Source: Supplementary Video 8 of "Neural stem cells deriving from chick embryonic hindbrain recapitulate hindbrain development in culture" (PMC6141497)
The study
The authors dissociate hindbrains of stage 18 HH chick embryos into single cells, grow them in culture, where they form multicellular spheres (neurospheres), and use live imaging, marker staining and cell sorting to examine how these cultures behave.

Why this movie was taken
It is part of the live-imaging description of cells in spheres after several days in culture. Hindbrains were electroporated in ovo at stage 15 HH with an mCherry-expressing plasmid, harvested at stage 18 HH, dissociated, and cultured for about four days before filming. Red is mCherry, which marks only the electroporated cells; grey is the transmitted-light view of the whole culture. There is a single panel with a large sphere in the middle. The thin red open arrow is an added annotation, not a cell. The methods give a ×10 objective, one image every 5 min and filming for up to 18 h; the exact span of this file is not stated. No clock or scale bar is visible in the frames supplied.

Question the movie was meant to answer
What do individual labelled cells in a sphere do over time, in position and in shape?

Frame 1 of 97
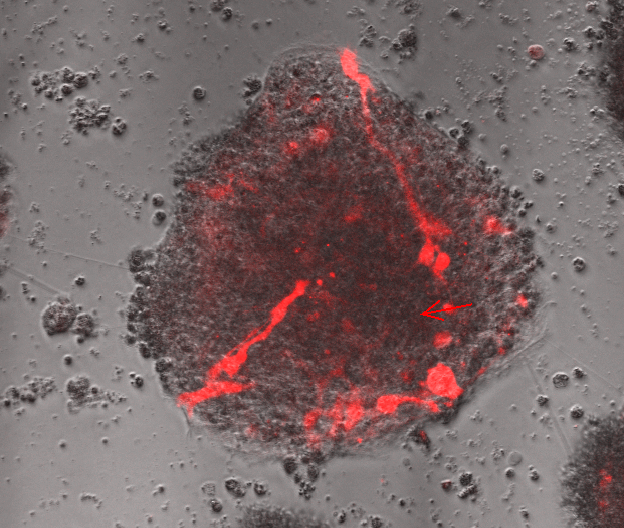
Dissociated hindbrain cells have rebuilt a dense multicellular neurosphere, where neural stem or progenitor cells probably coexist with differentiating neurons. In the intact hindbrain, neuroepithelial progenitors span the wall with long apical and basal processes, shuttle their nuclei along them and round up to divide, while newborn neurons detach and migrate. Dissociation destroys that layout, so the movie asks whether cells in the new aggregate stay put or keep moving and remodelling. The electroporated plasmid labels only some cells, so mCherry picks out individual shapes in an otherwise crowded tissue; unlabelled cells are not absent, just unseen.

At the start, the labelled cells already differ in shape. One long process runs from the sphere's edge inward to a swelling beside two rounded bodies, which could be recent sisters or simply neighbours. Another elongated, apparently bipolar profile, possibly more than one cell, reaches from the opposite edge toward the core. These resemble radial progenitors or migrating neurons, but shape alone cannot decide. Near the margin sit a large rounded body, perhaps several cells, and shorter cells with processes. Dim, blurred mCherry elsewhere probably comes from cells out of focus. Thin fibres cross the substrate outside the sphere, probably neurites. Motion cannot be judged yet.

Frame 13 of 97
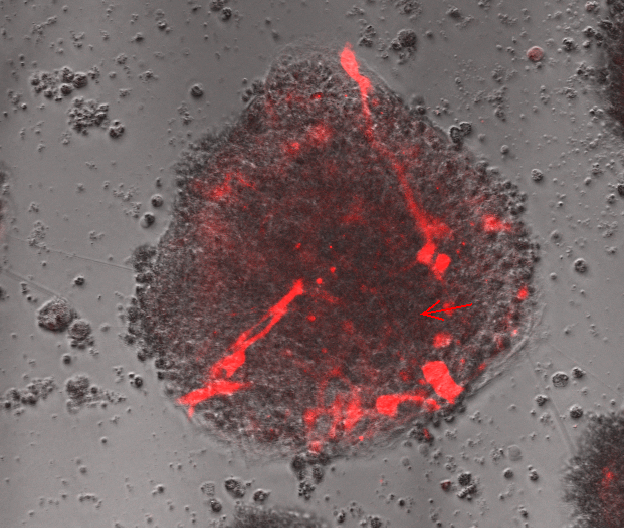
One marginal cell rounds up and then re-elongates while the sphere keeps its overall architecture, over roughly an hour if every 5-minute image was kept. Its large mCherry-labelled body loses a small inner nub and is smoothly round within about 20 minutes, then lengthens by about a third with a slight waist, ending barrel-shaped. Two very faint, beaded, nearly parallel threads run inward from it and become easier to see as it lengthens. In human forebrain, radial glia in mitosis round up while their basal fibre thins to a barely visible, varicose thread, whereas earlier neuroepithelial cells withdraw it (PMC5290330). Division is therefore possible, but there is no chromosome marker, the body is unusually large, and its mCherry is saturated, so a boundary between daughters or overlapping cells would not show. The threads could also belong to a neighbour.

The long radial cells stay extended and their ends barely shift, which suggests that adhesion and the cytoskeleton hold them in place. The two paired bodies also stay together, becoming only more angular; one fine process leads from them inward and another outward to a small labelled body. Whether they are sisters is unresolved. Shape changes faster than position here, and no labelled cell has clearly migrated.

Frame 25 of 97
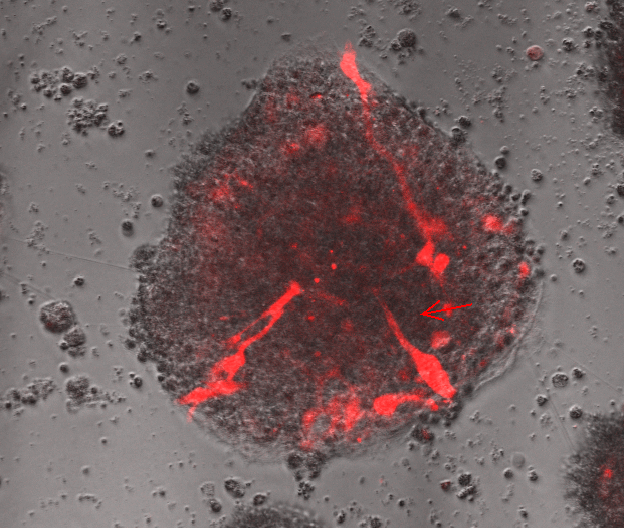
The marginal cell is changing from a compact body into a polarised, elongated one, sending a process from its inward-facing end toward the sphere's centre. Over about another hour at the 5-minute interval, its inner corner draws to a point and then lengthens steadily into a tapering process that gains more than twice the width of the rounded body, while the body slims and its outer end stays at the margin. Cytoplasm is probably moving into the process as microtubules and actin support its extension.

The thick tip advances along the faint threads that already lay in its path, and one thread continues well beyond it, so the cell is probably refilling a thin retained process, or growing along a neighbour's fibre, rather than pioneering a new route. Radial glia elsewhere re-expand a thinned fibre after mitosis (PMC5290330). Separate daughters do not appear, but the saturated label could hide them. The shape would also suit a neuron extending a neurite, and the body has hardly moved inward except by lengthening.

Remodelling is not confined to this cell. In the two-stranded group on the other side of the centre, the outer end of one strand comes away from the labelled body it had touched and ends free. The paired bodies largely hold position.

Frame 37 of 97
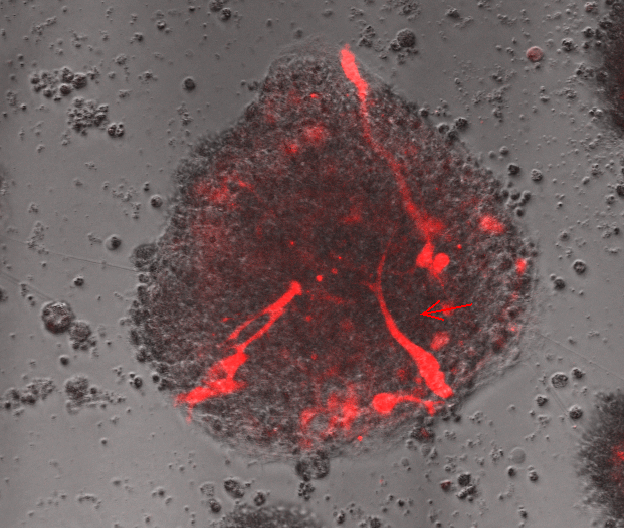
The marginal cell keeps lengthening its process without a pause, while its outer end stays anchored near the sphere's edge. The thick shaft reaches a fork in the first third of the interval; beyond it one slender branch continues, bending toward the process from the far edge, and a short spur stays at the fork. The tip advances at roughly three-quarters of its previous pace, and the shaft thickens behind it, so cytoplasm is probably still flowing inward, with microtubules filling the shaft.

The slender branch follows the line of a faint thread that was already visible before the tip arrived, and the spur appears where that thread bends. This favours refilling of a retained, already branched process, or growth along an existing fibre, over free exploration. The spur could still be actin-based sprouting, as growth cones and side branches mark true regrowth in human neuroepithelial cells (PMC5290330). An early neuron and a progenitor rebuilding its process both remain possible, and the body has not followed as it would in clear migration.

The other radial cells keep their span. The paired bodies stay together with only mild rounding, their fine inward process still reaching toward the slender branch. This growth does not reflect movement of the whole sphere.

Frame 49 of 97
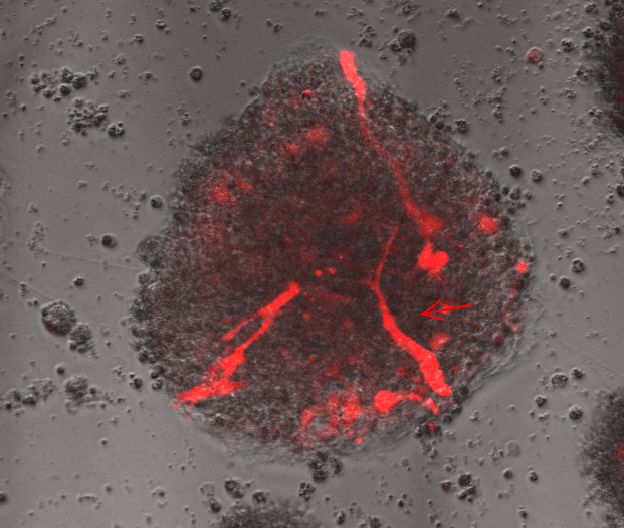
The marginal cell goes on lengthening its slender branch while strengthening the shaft behind it. The branch grows by about three-quarters of its length toward the long process from the far edge, at a little over half the previous interval's pace, and the short spur at the fork remains. The outer end stays anchored as the shaft thickens, and by the middle of the interval a small swelling appears partway along it and persists. Cytoplasm is probably still entering the shaft, with microtubules stabilising it. The swelling could be a dilation like the one that forms in the leading process before the nucleus moves in migrating cortical neurons (PMC5532600), or simply a bolus of transported material. Without a nuclear marker, and with the cell body barely displaced, migration is not shown.

The two-stranded group keeps its ends fixed while its strands appear joined over slightly more of their inner length, perhaps by thickening or closer apposition. The paired bodies press closer, and their cleft closes from view; overlap could produce this as readily as contact. Cells here continue to remodel within a stable sphere.

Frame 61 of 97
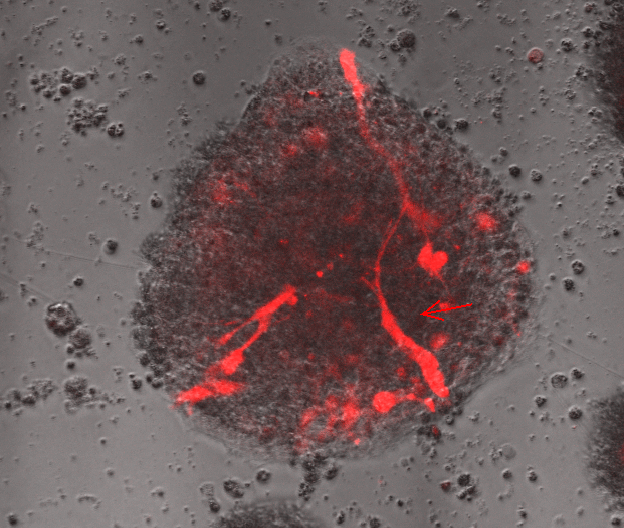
The marginal cell's slender branch, still lengthening but more slowly, now meets the long process from the far edge. It closes the remaining gap about two-thirds of the way through the interval, while the outer end stays anchored and the swelling on the shaft holds its place. As they meet, mCherry brightens at the meeting point. The tip may be adhering to its neighbour's process, as growth cones and migrating neurons do elsewhere, but overlapping signals from cells at different depths would brighten there too. The spur at the fork now splits into short prongs, so local sprouting continues.

Other cells are remodelling too. The swelling on the far-edge process beside the paired bodies loses nearly half its signal, through cytoplasm moving away or the cell leaving focus; a fine strand now shows between it and the pair. The paired bodies keep the thin outward process they have had all along. In the two-stranded group, the labelled body draws into a compact swelling and its link to the marginal foot thins, so that two bodies can be made out at the foot. This could be cytoplasm or a nucleus shifting inward, or overlapping cells becoming distinct. The paired bodies have not separated, so whether they are sisters remains open.

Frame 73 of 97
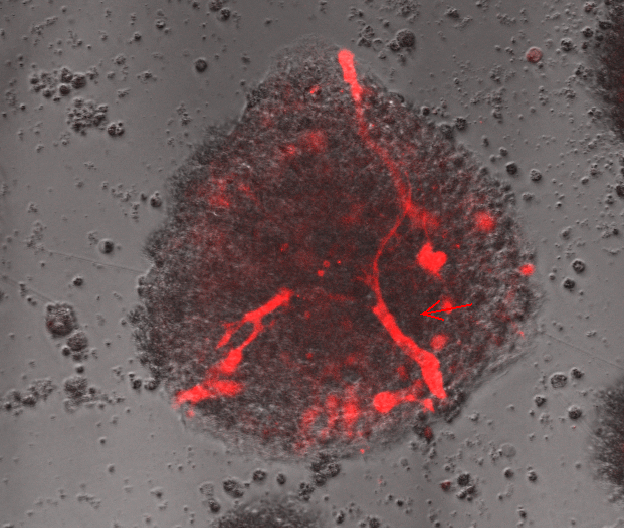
A new strand now grows on from the point where the marginal cell's slender branch met the process from the far edge. It appears about halfway through the interval and lengthens alongside that process, back toward the far margin. It is probably the branch continuing along its neighbour, as growth cones do along fibres elsewhere, but it could be a side sprout of the far-edge cell itself; one label cannot separate them. The branch keeps its meeting point throughout, which favours a stable contact over brief probing, though crossing at different depths remains possible.

The marginal cell's outer foot stays anchored while the thick part of the shaft advances slightly inward, ending in a blunt step where the slender branch begins; a shoulder sets the cell body off from a more even shaft. Cytoplasm is probably still moving into the process, but a nucleus is not marked and the body has not followed. The prongs of the spur persist, less distinct at the end.

In the two-stranded group, the free end of one strand thickens into a short stub, a thin side process becomes visible near the junction of the strands, and the inner end begins to draw back slightly. The paired bodies' outward process dims but still spans to the small labelled body; the bodies stay together. Cells are remodelling processes with little displacement.

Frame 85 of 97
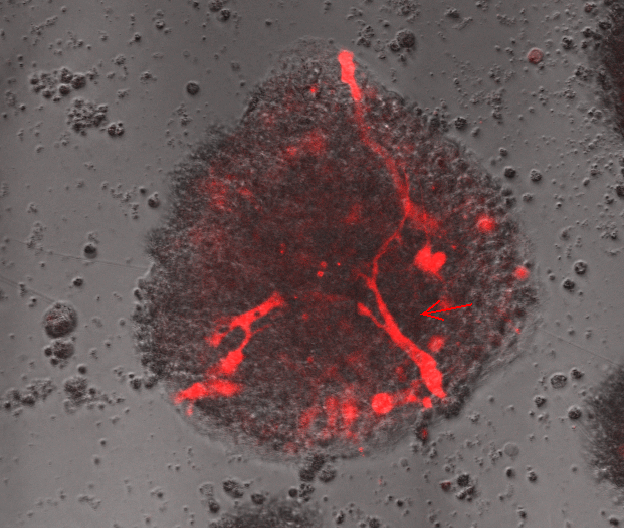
The marginal cell now splits a side branch off its shaft while keeping its long reach across the centre. A cleft opens at the blunt step early in the interval and deepens steadily toward the cell body; by the end the branch is a thin stalk with a swollen tip. Its tip swings away from the shaft but hardly advances inward, so this looks more like separation along the shaft than outgrowth from a new tip, perhaps with microtubules sorting into two bundles. A second process lying against the shaft could peel away similarly. It might even be a sister's, since in dividing human radial glia one daughter grows its own fibre along the other's (PMC5290330). The step I read as advancing cytoplasm was therefore at least partly this branch.

The main shaft now tapers smoothly into the slender branch. Its apparent meeting with the far-edge process persists, and the strand beyond that point goes on lengthening alongside that process. A spur remains at the fork. In the two-stranded group, the inner end retracts markedly toward its margin, a small gap opens in the shaft, the free strand ends in a bulb and the side process at the junction lengthens. This cell or pair of cells is shortening while extending side processes, so growth is not shared by all. The paired bodies stay together, and the anchored cells still do not migrate.

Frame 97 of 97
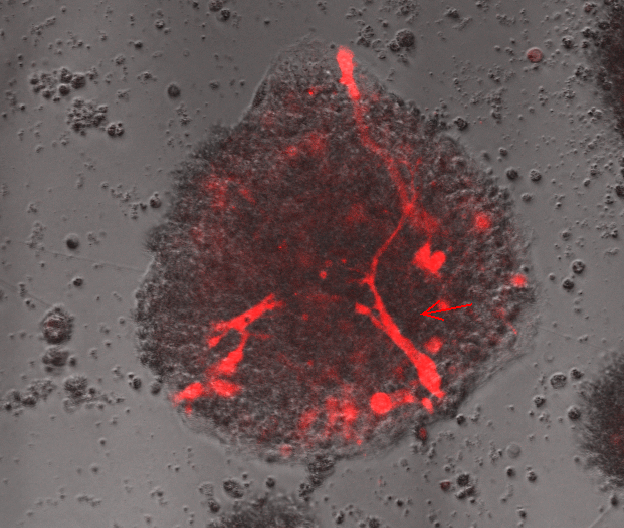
The marginal cell keeps its side branch but stops separating it. The cleft does not deepen further and the thin stalk thickens while the blunt tip barely moves, so cytoplasm is probably refilling the neck; a small bump on the main shaft meets the branch's tip, leaving a narrow window between them. The branch could also be a neighbour's process settling back against the shaft. At the fork, the spur spreads into fine prongs late in the interval, suggesting that actin-based probing continues. The slender branch keeps its apparent contact with the far-edge process, and the strand beyond the meeting point now reaches and crosses a fine fibre that arcs beside that process.

In the two-stranded group the inner end draws back only a little more, its thin side process becomes shorter and thicker by the end, and the two bodies at its marginal foot move further apart. They may be overlapping cells separating; no mitosis was seen there.

Over roughly eight hours, if every image was kept, these cells kept their outer ends largely in place while repeatedly rebuilding their processes. Neither division nor migration was established, and cell identity needs markers.

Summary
Dissociated hindbrain cells have rebuilt a neurosphere in which some mCherry-labelled cells keep an outer foot at the margin and extend processes toward the centre of the projected view. Times assume that every 5-minute image was kept. A compact marginal cell rounds and re-elongates during the first hour, then lengthens an inward process continuously. The process passes a fork between 2 and 3 h, slows, and its slender branch appears to meet a long process from the far edge at about 4.7 h. From about 5.5 h a further strand grows from the meeting point along that process. Between 6 and 7 h a side branch separates from the shaft, then stays. Cytoplasmic flow and microtubule support probably thicken the shaft, with actin driving the tips.

The two-stranded group on the other side behaves differently. One strand comes free by about 2 h; its inner end draws back from about 4.5 h, fastest between 6 and 7 h, while it puts out a side process and the bodies near its foot come apart. The paired bodies stay together. Outer feet barely move, so shape changes far more than position.

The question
The movie answers partly. Individual cells clearly change shape while largely holding position. The marginal cell shows this best: compact in frame 1, with an inward process in frame 25, a long branch in frames 37–57 and an additional side branch in frames 77–97, its outer foot anchored throughout. The authors describe the event as a neurite extending on the sphere's surface; the long, branching, contact-making process fits that, but neither neuronal identity nor depth can be read from this view. Growth is not universal: the two-stranded group shortens between frames 53 and 97, and the paired bodies mainly change contour. Cell-body or nuclear migration is not established, nor is division. One projected view, no nuclear or identity marker and saturated label inside the bodies leave those points open.

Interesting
1. Several labelled cells are anchored at the margin and point toward a common centre (frames 25–97), which could mean that the sphere rebuilds radial polarity, or only that neurites run inward over its surface. I am moderately sure of the projected geometry, but not that it is apicobasal. Stain for laminin, ZO-1 and N-cadherin, and map cell orientation in three dimensions.

2. Faint beaded threads lay along the marginal cell's later route, including the slender branch, from about frames 9–22, before the thick tip arrived. Radial glia thin their fibre to a varicose thread in mitosis and refill it afterwards, while the other daughter grows its own fibre alongside (PMC5290330); rounding, a waist, two parallel threads and a later side branch would fit. Growth along a neighbour's fibre would also explain the route. The threads are clear, their owner is not. Image membrane-GFP with H2B at shorter intervals, then stain the same cell for Sox2 and a neuronal marker.

3. The slender branch seems to meet the far-edge process at about frame 57 and keeps that position to frame 97, while a strand grows on from the meeting point from about frame 66. It could be adhesion followed by growth along a neighbour, or a sprout of the neighbour. Persistence is fairly clear, contact uncertain. Test with two-colour confocal imaging, then cut the target process or block N-cadherin.

